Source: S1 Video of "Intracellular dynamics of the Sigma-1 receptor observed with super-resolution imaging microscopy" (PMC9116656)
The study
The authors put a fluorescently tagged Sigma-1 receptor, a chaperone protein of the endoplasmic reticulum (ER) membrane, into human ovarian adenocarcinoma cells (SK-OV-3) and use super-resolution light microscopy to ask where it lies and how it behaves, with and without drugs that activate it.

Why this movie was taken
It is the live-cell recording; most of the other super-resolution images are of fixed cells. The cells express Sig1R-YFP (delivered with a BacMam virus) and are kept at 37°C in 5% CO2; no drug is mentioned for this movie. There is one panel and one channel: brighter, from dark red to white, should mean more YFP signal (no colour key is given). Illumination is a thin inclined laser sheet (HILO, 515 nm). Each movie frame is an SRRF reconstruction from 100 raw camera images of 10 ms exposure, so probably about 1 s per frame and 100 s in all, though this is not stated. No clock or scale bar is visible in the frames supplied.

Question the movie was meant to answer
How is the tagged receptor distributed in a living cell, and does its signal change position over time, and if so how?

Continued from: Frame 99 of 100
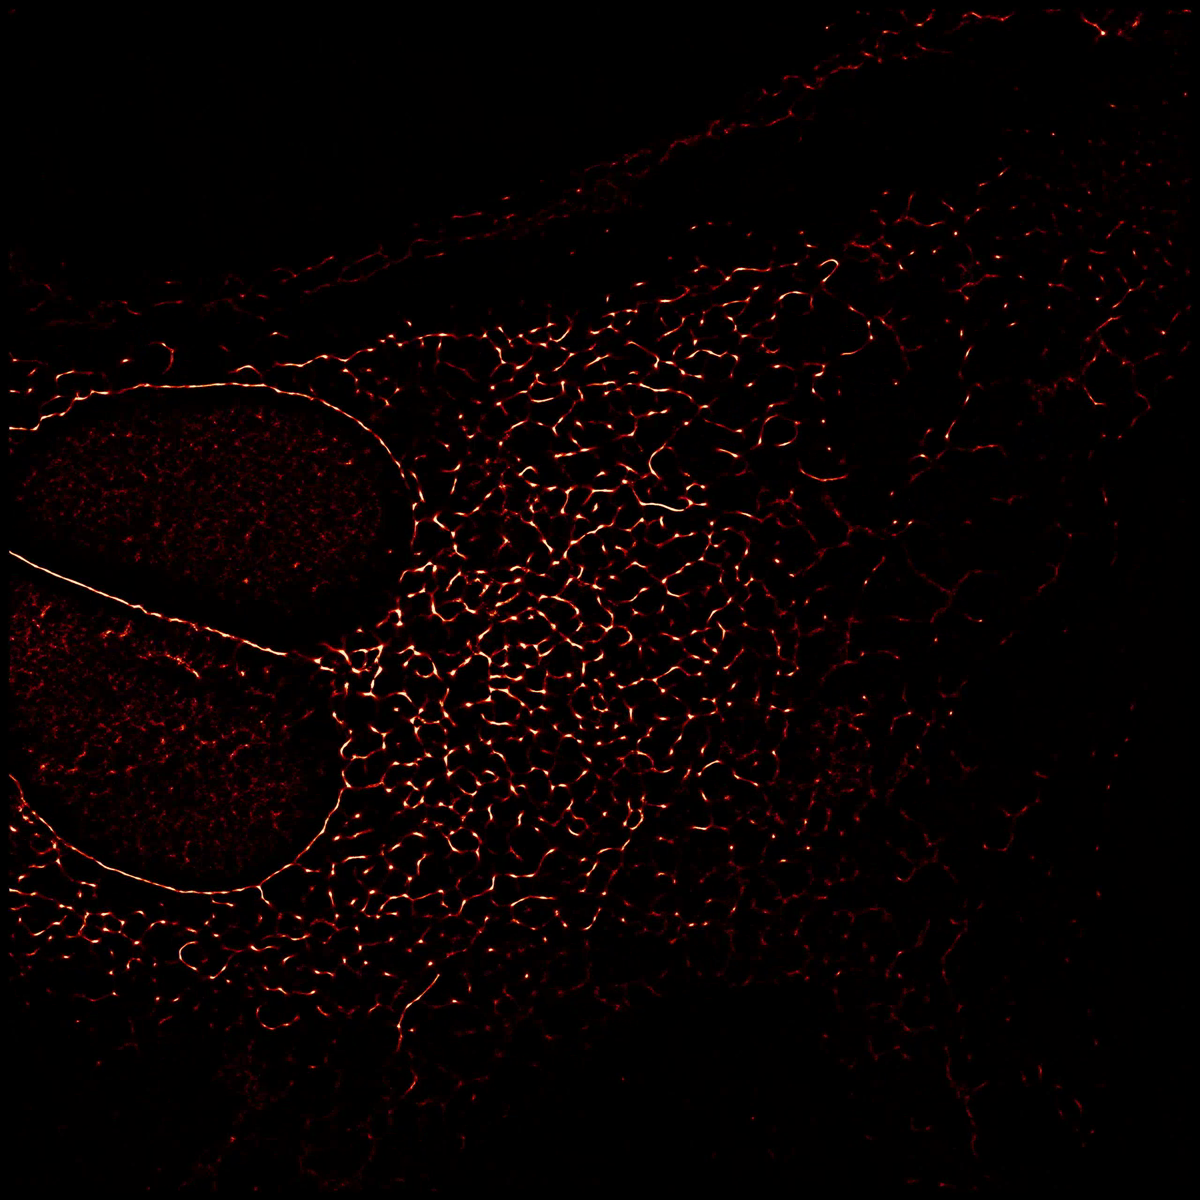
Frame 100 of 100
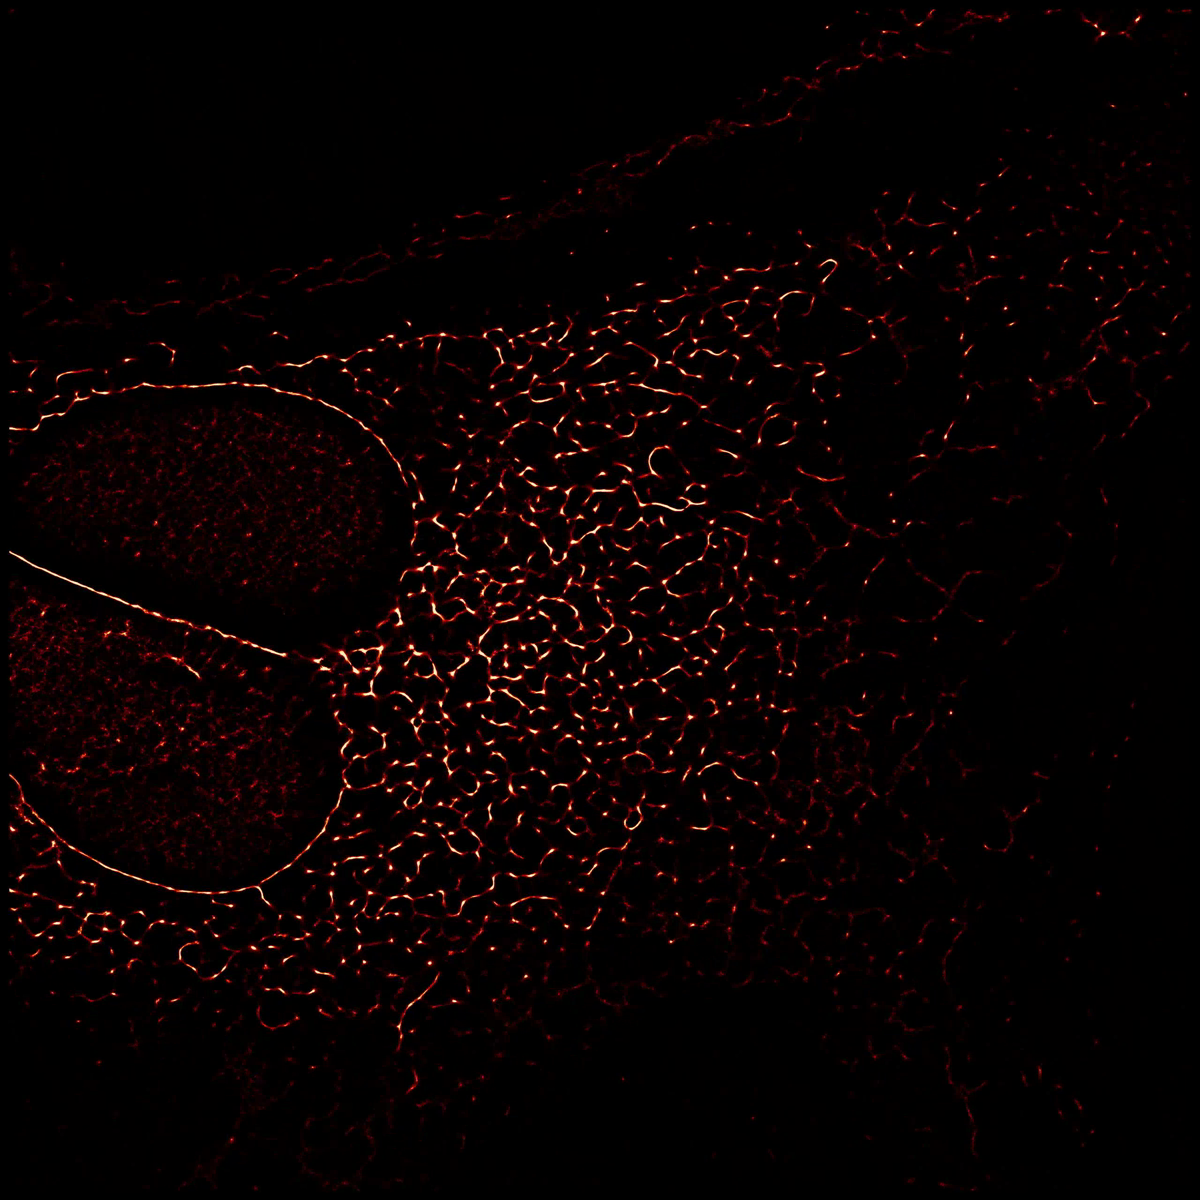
Over this last step, probably about 1 s, the ER keeps most of its connections, so the rewiring described earlier builds up from small local shifts. In the dense zone, the curved tubule that became distinct by about frame 97 now arches over at its upper end into a rounder hook, while the nearly straight tubule below it holds its course. A sliding junction or a changed pull at one end could bend it this way, but no later frame shows whether the shape lasts. The curved strand at the upper side of the ER-poor space is now broken into pieces; one reconstruction cannot separate retraction from loss out of the thin illuminated sheet or SRRF flicker.

The flattened tubule below that space and the tight arch at the upper margin persist, as do the nuclear rims and perinuclear Sig1R-YFP enrichment. The recording therefore closes with the receptor still distributed as the ER is, without visible net redistribution; its diffusion within the membrane remains untested.

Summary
The ER membrane is one continuous system, and Sig1R-YFP marks both its nuclear envelope and its tubular network. Over 100 frames (about 100 s, if frames are about 1 s apart) the tubules kept reshaping within a mesh of roughly constant extent: neighbouring frames are nearly alike, but similarity in the dense mesh falls to about half after some 20 frames. A hooked tubule parted at its bend by frames 7–9. Its remaining limb was joined at both ends around frames 25–29, bowed by frames 37–38, opened by frames 44–45, rejoined its partner by frames 52–53, was part of a new hook at frames 67–68 and met a three-way junction at frame 69. A strand bridged the ER-poor space from about frame 72 to 86. An arc at the upper margin persisted throughout, from rounded arc through shallow wave to tight hook.

These changes fit junction sliding, fusion and branch release under tension, as in other cells [PMC11494354]; motors and atlastins were not tested here. Some strands may simply have left the thin illuminated sheet. The nuclear envelope kept its form but moved slowly: the lower nucleus and the shared border crept toward the upper nucleus, the border by up to 3–4% of that nucleus's width.

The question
The movie answers the question partly. Distribution is clear: from frame 1 to 100, Sig1R-YFP lines the nuclear rims, is strongest in the perinuclear mesh and fades toward the periphery. Position also changes, by local movement of membrane, without net redistribution: mean signal beside the nuclei ends within about 5% of its start, and no outer zone gains, although SRRF brightness is not a direct count of receptors. Bright spots cannot be followed, so receptor clusters and diffusion within the membrane remain unresolved. Without a second ER marker, receptor enrichment cannot be separated from membrane density, and without a drug-treated recording, nothing can be said about activation.

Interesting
A short bright strand lies over the lower nucleus near the shared border throughout, and moves with that border as it creeps. This favours an envelope fold or invagination, where electron microscopy in another cell line has placed this receptor [PMC5584251], over free ER above the nucleus. ER in a cleft between the nuclei is also possible. Confidence is moderate; z-stacks with lamin and DNA labels would decide.

A nearly empty strip separates the main mesh from a dim ER band along the upper cell edge throughout. Actin bundles or thin cytoplasm might exclude ER, or the band may belong to a neighbouring cell. The gap is certain, its cause is not; membrane, actin and microtubule labels would test this.

Several tubules can be followed for most of the movie, including the upper-margin arc and the lower border of the ER-poor space, while many of their junctions change within seconds. This may reflect tethering of some tubules while their junctions slide. Confidence is moderate, because focus and SRRF affect apparent lifetimes. Volumetric imaging with microtubule and mitochondrial labels, then brief nocodazole, would test it.

